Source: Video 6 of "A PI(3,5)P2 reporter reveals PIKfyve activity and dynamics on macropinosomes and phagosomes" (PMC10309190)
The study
The authors develop a live-cell reporter for the signalling lipid PI(3,5)P2, made by the lipid kinase PIKfyve, and use live imaging in the amoeba Dictyostelium discoideum to study the enzyme and its product while cells take up particles and fluid.

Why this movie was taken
It follows the enzyme itself, not the lipid reporter, during phagocytosis. The cell is a Dictyostelium PIKfyve knockout (ΔPIKfyve) expressing GFP-tagged PIKfyve (white; the label says PIKfyve-GFP, the caption GFP-PIKfyve), so no untagged endogenous PIKfyve competes with it. Blue particles are Saccharomyces cerevisiae yeast labelled with Alexa405. Single panel, spinning-disc microscopy, one image every 20 s; the printed clock runs from -60 s to 680 s. Time zero is probably engulfment, but the caption does not define it. About 38 of the 76 file frames are distinct, so images appear to be repeated. Scale bar 2 µm.

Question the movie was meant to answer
Where is PIKfyve-GFP in the cell before, during and after a yeast is taken up, and does its distribution change over time?

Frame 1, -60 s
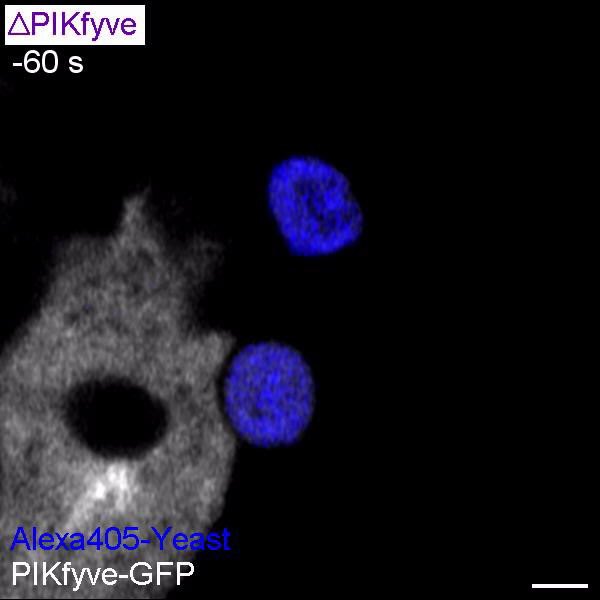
This Dictyostelium amoeba is a professional phagocyte: it wraps particles in an actin-driven cup, seals them into a phagosome, then remodels that membrane for digestion. From other work, new phagosomes carry PI3P from soon after engulfment (PMC6382210). PIKfyve can bind PI3P through its FYVE domain and phosphorylates it to PI(3,5)P2, which promotes phagosome maturation. Because the only PIKfyve here is the tagged copy, the GFP shows where the enzyme is, though not how active it is or where its product accumulates. The experiment asks when the enzyme reaches the membrane around a yeast, and whether it stays.

The cell is still in the pre-uptake state. One yeast lies against its flank, outside the cell, with a short lip of cytoplasm beside its upper edge that may be the start of a cup; a second yeast lies free. Much of the PIKfyve is spread through the cytoplasm, with no enrichment at the contact site. A brighter cluster deep in the cell is probably enzyme on crowded endosomal vesicles. Next to it, a compartment about 3.5 µm across excludes the enzyme and has no PIKfyve rim. It is probably the nucleus: in another cell of this study, a similar compartment excludes PIKfyve-GFP but holds more of an RFP lipid probe than the cytoplasm does, which a fluid-filled vacuole would not. The Dictyostelium centrosome is attached to the nucleus (PMC11816917), a likely gathering point for the endosomes.

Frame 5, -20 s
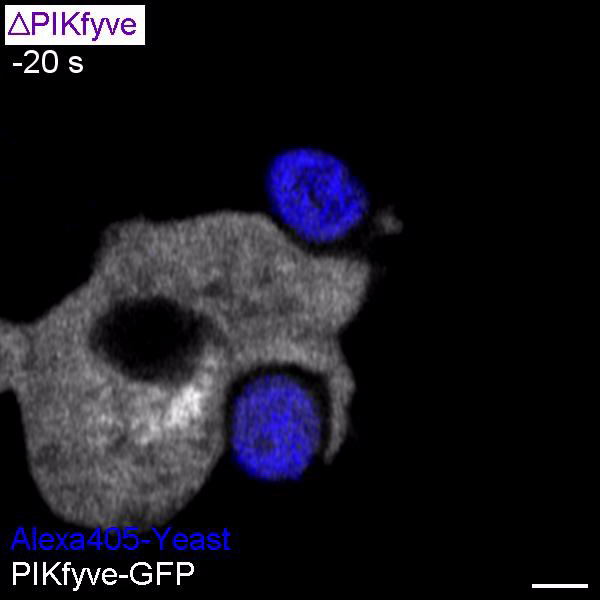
The amoeba is now engulfing the first yeast, confirming that the lip seen earlier was the start of a phagocytic cup. Over 40 s it extends first across the yeast's upper face, then bends down the far side as an arm less than 1 µm thick. The cup is still open below, so there is no sealed phagosome in this plane. This speed and sheet-like shape fit actin polymerizing at the rim while the membrane follows the particle, although actin is not labelled.

PIKfyve fills the growing cup. Along the cup base it forms a diffuse zone about 1 µm deep and up to a third brighter than the cytoplasm, while the arm stays nearer cytoplasmic level. The zone is too broad for a membrane line, so it is probably cytoplasm without organelles, or vesicles of the nearby cluster, rather than recruitment to the cup. The enzyme thus shows no clear sign of helping to build the cup, as expected if its recruitment awaits PI3P after sealing. The bright PIKfyve cluster stays beside the nucleus and now lies near the cup base, probably carried there as the cell reshapes. The cell also advances to the second yeast and curves against it, perhaps starting another cup.

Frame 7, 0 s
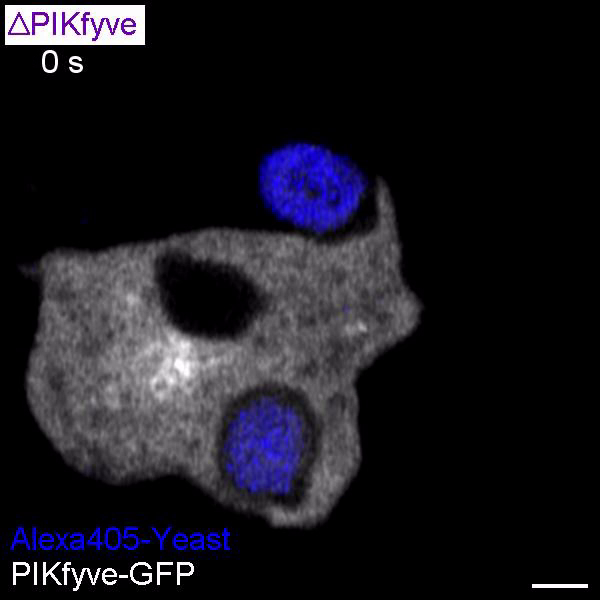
The amoeba has closed its cup around the first yeast: within 20 s, cytoplasm has joined beneath the particle and now surrounds it in this plane. The far arm has thickened to about 1.5 µm, while the lower wall is thinner and dimmer, probably where the lips met last. This supports reading time zero as engulfment, although membrane fission and sealing out of plane cannot be seen directly.

PIKfyve still forms no bright rim on the new phagosome. The dark band around the yeast was already present in the open cup, so it is probably cell wall, trapped fluid or cortical actin excluding the enzyme. Closure alone therefore does not bring detectable PIKfyve in at once, consistent with a need for PI3P to build up first. The bright cluster remains beside the large compartment and includes a small ring, which supports enzyme on endosomal vesicles.

The cell also raises a thin arm about 2 µm along the second yeast, confirming a second cup.

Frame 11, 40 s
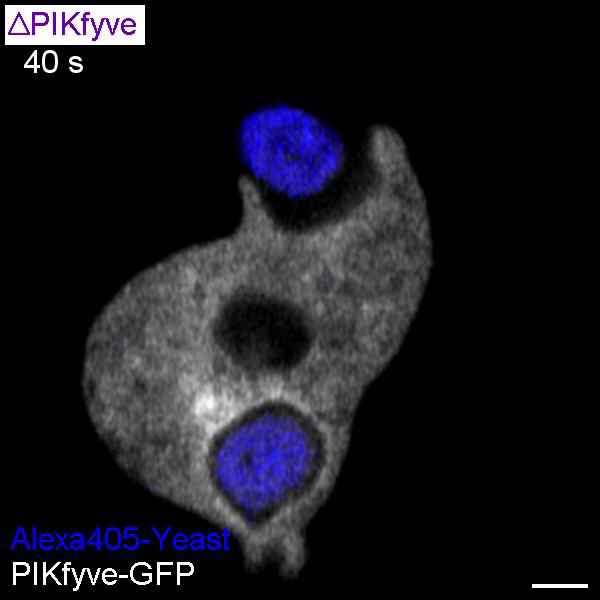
The new phagosome now seems to be recruiting PIKfyve. At 20 s the enzyme around the yeast was still at about cytoplasmic level, but by 40 s a thin, uneven line of PIKfyve, about 1.2 times the nearby cytoplasm, follows much of the phagosome edge. This fits PI3P building up after closure and capturing the enzyme through its FYVE domain, though PI3P is not labelled; in other Dictyostelium cells a PI3P probe rings the phagosome within 60 s of engulfment (PMC13143211). The endosomal cluster now touches the side facing the cell interior, so PIKfyve-bearing vesicles docking there could contribute to the rim. The pocket that lay beside the yeast at 20 s is now a narrow, pointed corner with yeast dye near its tip. The phagosome has probably turned or drawn in, though one plane cannot show whether it lost fluid or membrane.

Meanwhile the cell has broadened its first arm at the second yeast and raised a second, about 2 µm long, on the other side. This open cup lacks a PIKfyve line, an internal control suggesting that recruitment follows closure rather than contact. Behind the phagosome, the cell extended a tail that has partly retracted and forked.

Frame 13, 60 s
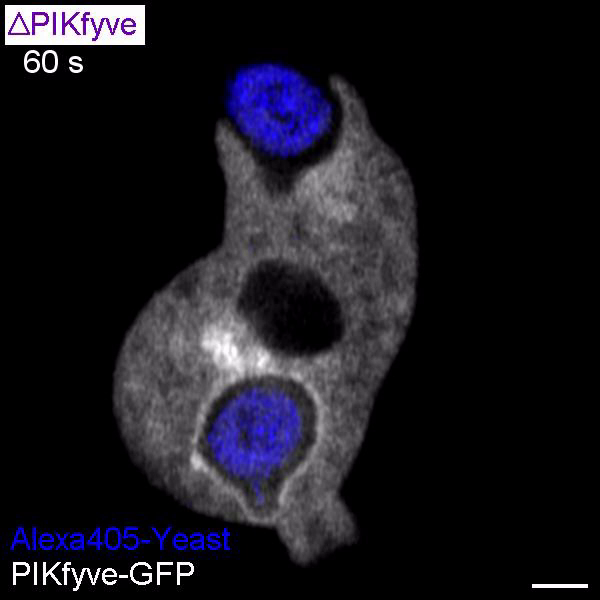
The phagosome has now clearly recruited PIKfyve. The faint, uneven line at 40 s has become a thin, sharp, nearly continuous rim within 20 s, about 1.5 times the neighbouring cytoplasm, including on the side far from the endosomal cluster. That even spread favours capture of cytosolic enzyme all over the membrane, probably by PI3P, over delivery from the cluster alone. A small spot on the rim could still be a docked vesicle.

The rim also maps the membrane: it lies about 0.5 µm outside the yeast dye, so most of the dark band is cell wall or fluid inside the phagosome, and cortical actin is a less likely explanation than I suggested earlier. The membrane draws out into a funnel toward the cell edge, with a thread of yeast dye inside. This may be a remnant of closure or membrane under tension.

The second cup lengthens along both sides of its yeast but stays open and without a rim, strengthening the internal control. The nucleus gains no rim either, as expected of a membrane outside the endocytic pathway.

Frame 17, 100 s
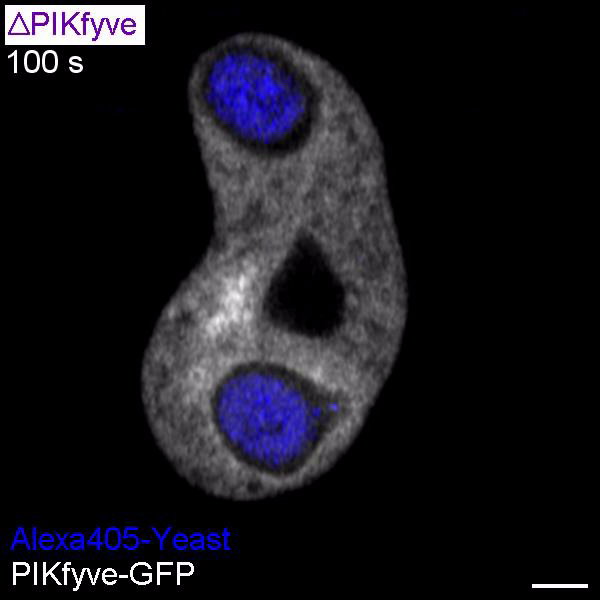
The amoeba appears to have closed around its second yeast while the first phagosome's PIKfyve rim weakens. The second cup was still open at 80 s, but by 100 s cytoplasm surrounds the particle in this plane, as little more than a thin film on its outer side. The new phagosome has no PIKfyve rim, as with the first yeast at closure, so it offers a second test of the delay.

On the first phagosome, the rim persists at full strength at 80 s, about 1.5 times the nearby cytoplasm, then becomes faint and patchy by 100 s, at about 1.2 times and clearest on the side facing the nearby cell edge. PIKfyve may be leaving as the membrane matures, but a focal shift could contribute, so one time point does not establish release.

The phagosome's funnel now points toward the cell's flank and still holds specks of yeast dye, while the rear tail has retracted. The phagosome has probably turned, which argues against the tail holding the funnel out. The nucleus is drawn into a teardrop as the cell elongates, so it yields to the forces reshaping the cytoplasm around it.

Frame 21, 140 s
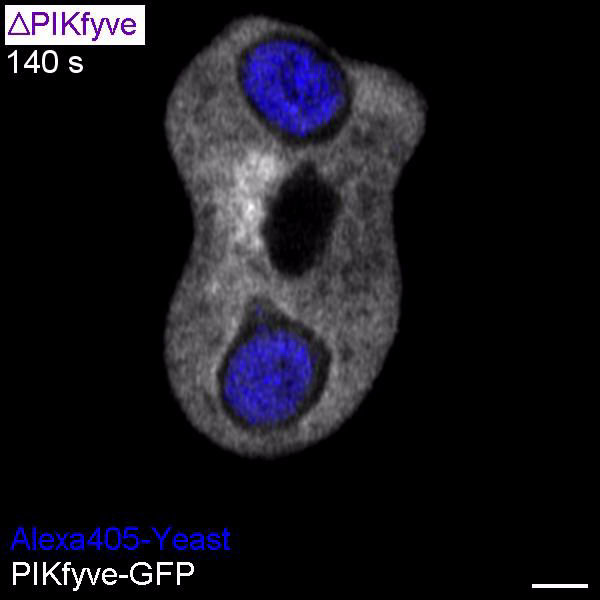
The first phagosome is losing its PIKfyve, but the loss is still partial. At 120 s the enzyme is brightest where the endosomal cluster presses against the phagosome, with a weak line elsewhere. By 140 s that band has gone and a thin line, about 1.2 to 1.3 times the nearby cytoplasm, remains along both flanks, against 1.5 times at 60 to 80 s. The decline now spans three images while the yeast stays well outlined, which favours release over a focal shift. Disappearance of PI3P is an unlikely cause: on wild-type Dictyostelium phagosomes a PI3P probe persists for at least 50 min (PMC13143211). PIKfyve is probably let go by another change, such as its own activity or fusion of other compartments. The 120 s band was probably crowded or docking vesicles, not a renewed rim.

The phagosome keeps its funnel but has turned roughly a quarter-turn in 40 s, so the funnel is part of it and not an anchor to the cell edge.

The second phagosome still lacks a rim. At 140 s its cover thins to almost nothing on one flank, so sealing may have come later than I inferred at 100 s.

The cluster and nucleus move together toward this phagosome, as expected of endosomes gathered around a centrosome attached to the nucleus.

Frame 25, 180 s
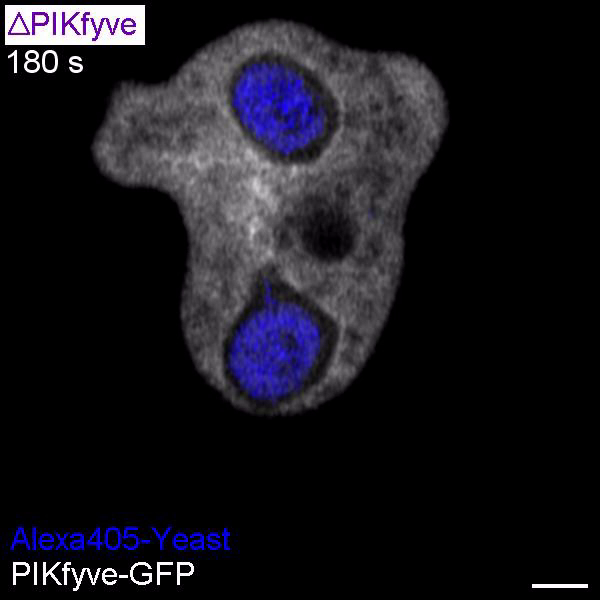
The second phagosome now seems to be recruiting PIKfyve. It has moved inward, its thin cytoplasmic cover has thickened to about 1 µm, and a faint, partial line of enzyme appears at 160 s and strengthens slightly by 180 s, to about 1.3 times the neighbouring cytoplasm. It lies mainly on the inner side and on the flank away from the new pseudopod. This fits a delay after sealing, as for the first yeast, with a weaker rim. The first phagosome keeps its funnel and mostly cytoplasmic-level edge, though a thin line on one flank shows that PIKfyve loss is incomplete.

The endosomal cluster, pressed near the second phagosome at 160 s, loosens by 180 s into smaller patches and ring-like vesicles, some trailing toward a new pseudopod about 3 µm long. The opposite end retracts, so the vesicles are probably redistributed as the cell reshapes.

The nucleus appears narrowed to under 2 µm, then as a smaller, soft-edged disc. The soft edge and small profile suggest that the imaging plane now cuts near its top or bottom, so the nucleus has probably tilted or moved in depth rather than shrunk.

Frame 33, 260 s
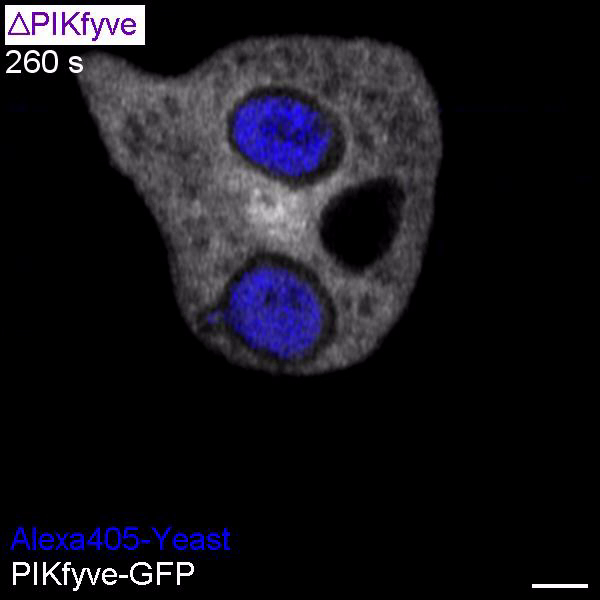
The second phagosome holds a weak PIKfyve line while the first loses its last trace. Around the second, a partial line 1.2 to 1.3 times the neighbouring cytoplasm persists from 180 to 260 s, clearest along one flank. It never becomes a bright rim, so it supports delayed recruitment but not the same strength. The first phagosome still has a faint line on one flank at 200 s, then falls to cytoplasmic level by 220 to 240 s and stays there, strengthening release over a focal shift.

The first phagosome turns again as a unit, its funnel and dye thread together. The thread may therefore be yeast material tenting the membrane, rather than a remnant of closure.

Both phagosomes converge, their centres moving from about 9 to 6 µm apart, while the endosomal cluster regathers between them. Cell shortening or microtubule transport could do this.

The nucleus regains its width of about 2.5 µm by 220 s and becomes sharp-edged again, as expected when it returns to the imaging plane. The cluster stays next to it throughout, consistent with endosomes held near the centrosome.

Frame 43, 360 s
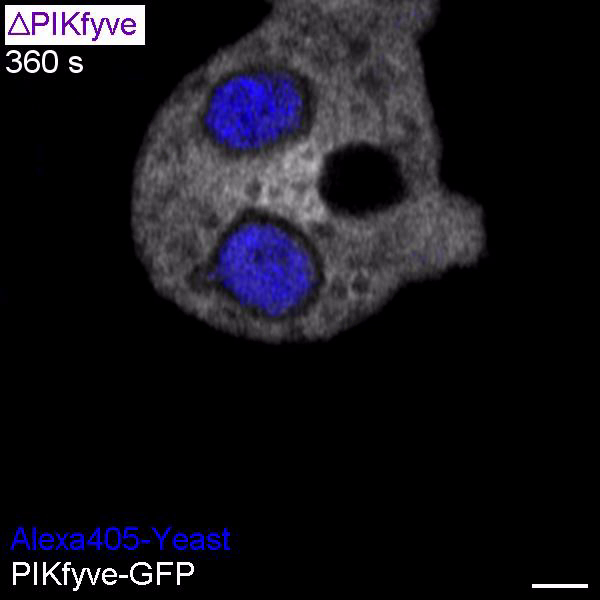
The cell has moved into a quieter maturation phase: neither phagosome builds a bright, full PIKfyve rim. The first, which still has its funnel, stays near cytoplasmic level, so the enzyme's main visit to it was transient. The second keeps its thin, partial line through 280 and 320 s, at about 1.2 to 1.3 times the nearby cytoplasm, and loses it by 360 s. Its enzyme thus stays roughly 3 min, weaker than the first rim but at least as long. Low PIKfyve need not mean low PI(3,5)P2: the product is not labelled here, and in another cell of this study its probe stays on the phagosome after PIKfyve has left.

The endosomal cluster spreads along the nucleus, splits into two patches at 300 s, then regathers between the phagosomes and loosens by 360 s, revealing ring-like vesicles. Similar small rings lie beside the first phagosome, without visible fusion. The nucleus repeatedly changes outline but keeps a similar cross-section, as expected of a soft body pushed about by its neighbours.

Meanwhile the cell withdraws its old pointed protrusion and extends new pseudopods elsewhere, probably shifting its contents.

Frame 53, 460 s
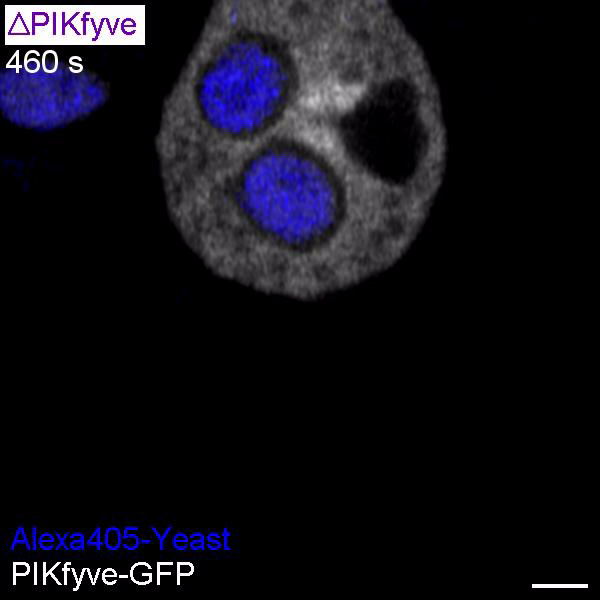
The amoeba is packing its two phagosomes and its PIKfyve-bearing endosomes closer together, while neither phagosome regains a full enzyme rim. The phagosome centres close from about 5.5 to 4 µm apart, mostly between 400 and 420 s, then hold. This step suggests that cell reshaping or a microtubule-based pull brought them together. The lateral pseudopod is gone by 380 s, leaving a rounded end that is probably the rear.

The endosomal cluster is drawn into a strip between the phagosomes and the nucleus, and by 460 s forms bright streaks reaching toward both phagosomes. The second phagosome's inner edge stays slightly bright there, but crowded vesicles could explain it without new recruitment. No fusion is visible.

The nucleus is pressed against the cell edge and stretches to about 5 µm by 420 s, then shortens to a teardrop whose tip points at the streaks. Crowding by the phagosomes probably deforms it; a pull through the attached centrosome is possible. The first phagosome's funnel is shallower at 460 s, through relaxation or tilt out of plane. A third yeast nears the cell without contact.

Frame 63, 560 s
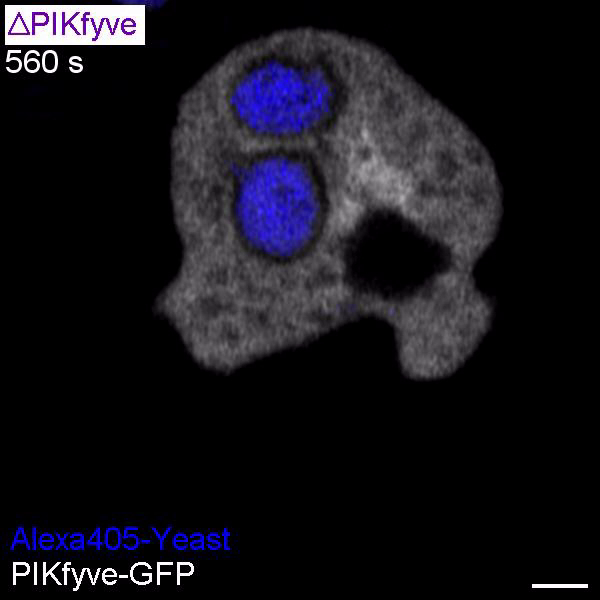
The amoeba has begun a burst of protrusion, while PIKfyve stays on its endosomal cluster and neither phagosome regains a rim. By 480 s a smooth bulge about 3 µm wide, free of visible organelles, has appeared beside the nucleus. Neighbouring protrusions broaden into a lobe by 520 s, and two more arms follow. The rounded end I called the rear has therefore become an active edge. Fresh protrusions look bright probably because they hold cytosolic enzyme without excluding organelles, not because PIKfyve is recruited there. Blebbing or actin polymerization could drive them; neither pressure nor actin is shown.

The cluster opens around a ring-edged vesicle at 480 s, regathers, then spreads along the nucleus by 560 s. It repeatedly touches the first phagosome without lighting its edge, so proximity alone does not restore a rim. The phagosomes stay about 4 µm apart with cytoplasm between them. The first's funnel is obvious again at 540 s, so tilt, not relaxation, probably made it look shallow at 460 s.

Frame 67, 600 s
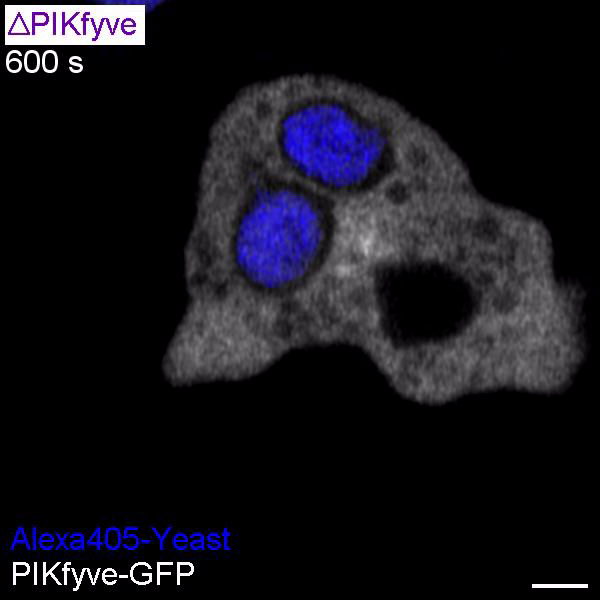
The amoeba turns its protrusions into movement, while both phagosomes stay without a PIKfyve rim. Over 40 s, the separate arms on the nuclear side join into a broad front that advances about 3 µm, and the edge behind the phagosomes retracts by nearly 2 µm, making the phagosome end the probable rear. The opposite lobe rounds off by 580 s, then a new arm grows there, so steering is still undecided.

At 580 s the new front is smooth and bright, but by 600 s it is dimmer and dark organelles lie in it. This supports cytosolic enzyme filling organelle-free space, not recruitment to the leading edge. The nucleus stretches toward the front, then rounds up about 2 µm further forward, probably carried with the cytoplasm or moved by the cytoskeleton.

The phagosomes swivel around each other by roughly 30°, still about 4 µm apart, with a thin septum of cytoplasm and no fusion. The endosomal cluster gathers beside them into a compact patch with two brighter spots, probably crowded vesicles.

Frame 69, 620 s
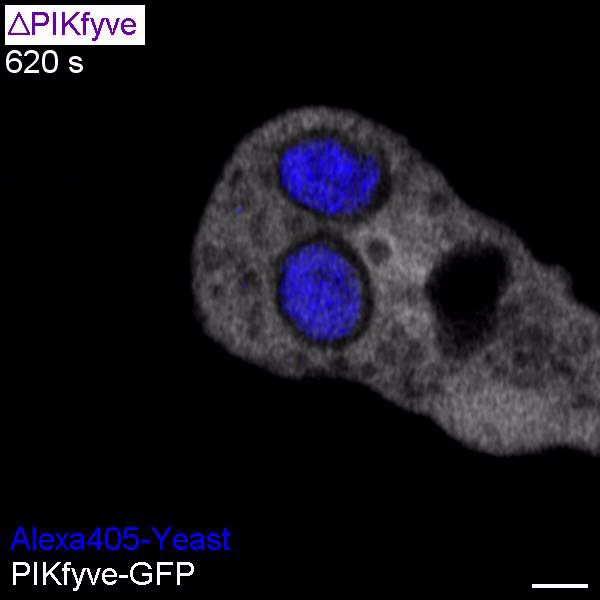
The amoeba has settled on one direction. The competing arm seen at 600 s is fully withdrawn within 20 s, and the rear edge behind the phagosomes retracts by about 1 µm. The front on the nuclear side extends beyond the field, leaving a cell with a rounded rear and a single advancing end. This probably combines actin-driven extension at the front with myosin II contraction at the rear, though neither protein is labelled. The nucleus is drawn into a teardrop about 1.5 µm further forward, while the phagosomes stay at the back, swivelling by roughly 25° and remaining about 4 µm apart.

The PIKfyve-bearing endosomes loosen: the compact patch with two bright spots becomes a diffuse zone between phagosomes and nucleus, including a ring around a vesicle about 1 µm wide. That ring is probably enzyme on an endosome, although crowded neighbours could outline it too. The zone lies behind the advancing nucleus, where the centrosome usually sits in migrating Dictyostelium (PMC9179490). It abuts one phagosome without producing a full rim, and no fusion is visible.

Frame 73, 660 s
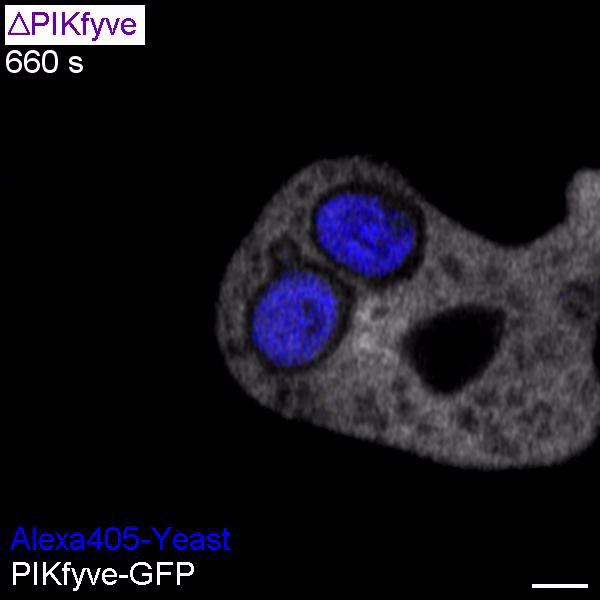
The amoeba has not held the single direction I reported at 620 s. By 640 s a blunt arm projects from the front's lower flank, and by 660 s that flank has rounded off while a bright, organelle-free arm rises on the opposite side. The front is therefore still splitting, though much of it lies outside the field. The rear keeps retracting, by almost 2 µm, probably through myosin II contraction.

The phagosomes swivel about 35° around each other, nearly all by 640 s, and stay roughly 4 µm apart with a thin septum and no fusion. The first is identified again by its funnel, now a pocket holding specks of yeast dye; a vesicle beside it could look similar.

The PIKfyve-bearing endosomes scatter around small vesicles at 640 s, then regather by 660 s into a patch between nucleus and phagosomes. It abuts the first phagosome without restoring a rim, so endosomal clustering remains separate from phagosome recruitment.

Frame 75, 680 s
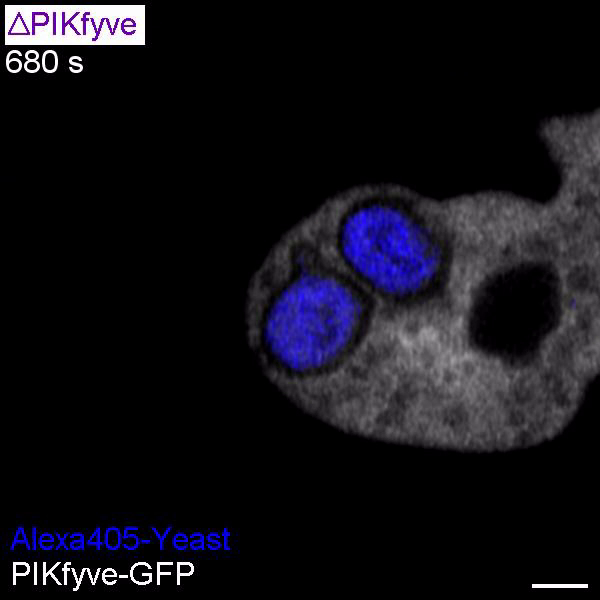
The amoeba swings its advance toward the new arm's side. That arm lengthens by nearly 2 µm, and the concave flank between it and the phagosomes fills into a smooth bulge almost 2 µm high. The opposite front flank rounds and draws in, while the rear retracts by about 1 µm, leaving only a thin cytoplasmic layer behind the phagosomes. The nucleus rounds up about 2.5 µm nearer the arm, probably carried with the turning cytoplasm. The phagosomes shift less and stay about 4 µm apart, the first keeping its funnel.

The PIKfyve-bearing endosomes loosen into streaks as this gap widens, and now lie slightly apart from the first phagosome, which still has no rim.

Across the movie, PIKfyve is mainly cytosolic and endosomal before uptake, undetectable as a rim at closure, clear around the first phagosome at 60 to 80 s, weak from 100 s and gone after about 200 s. The second phagosome gives weaker support: a partial line from 160 to about 340 s. How long PI(3,5)P2 persists remains untested here.

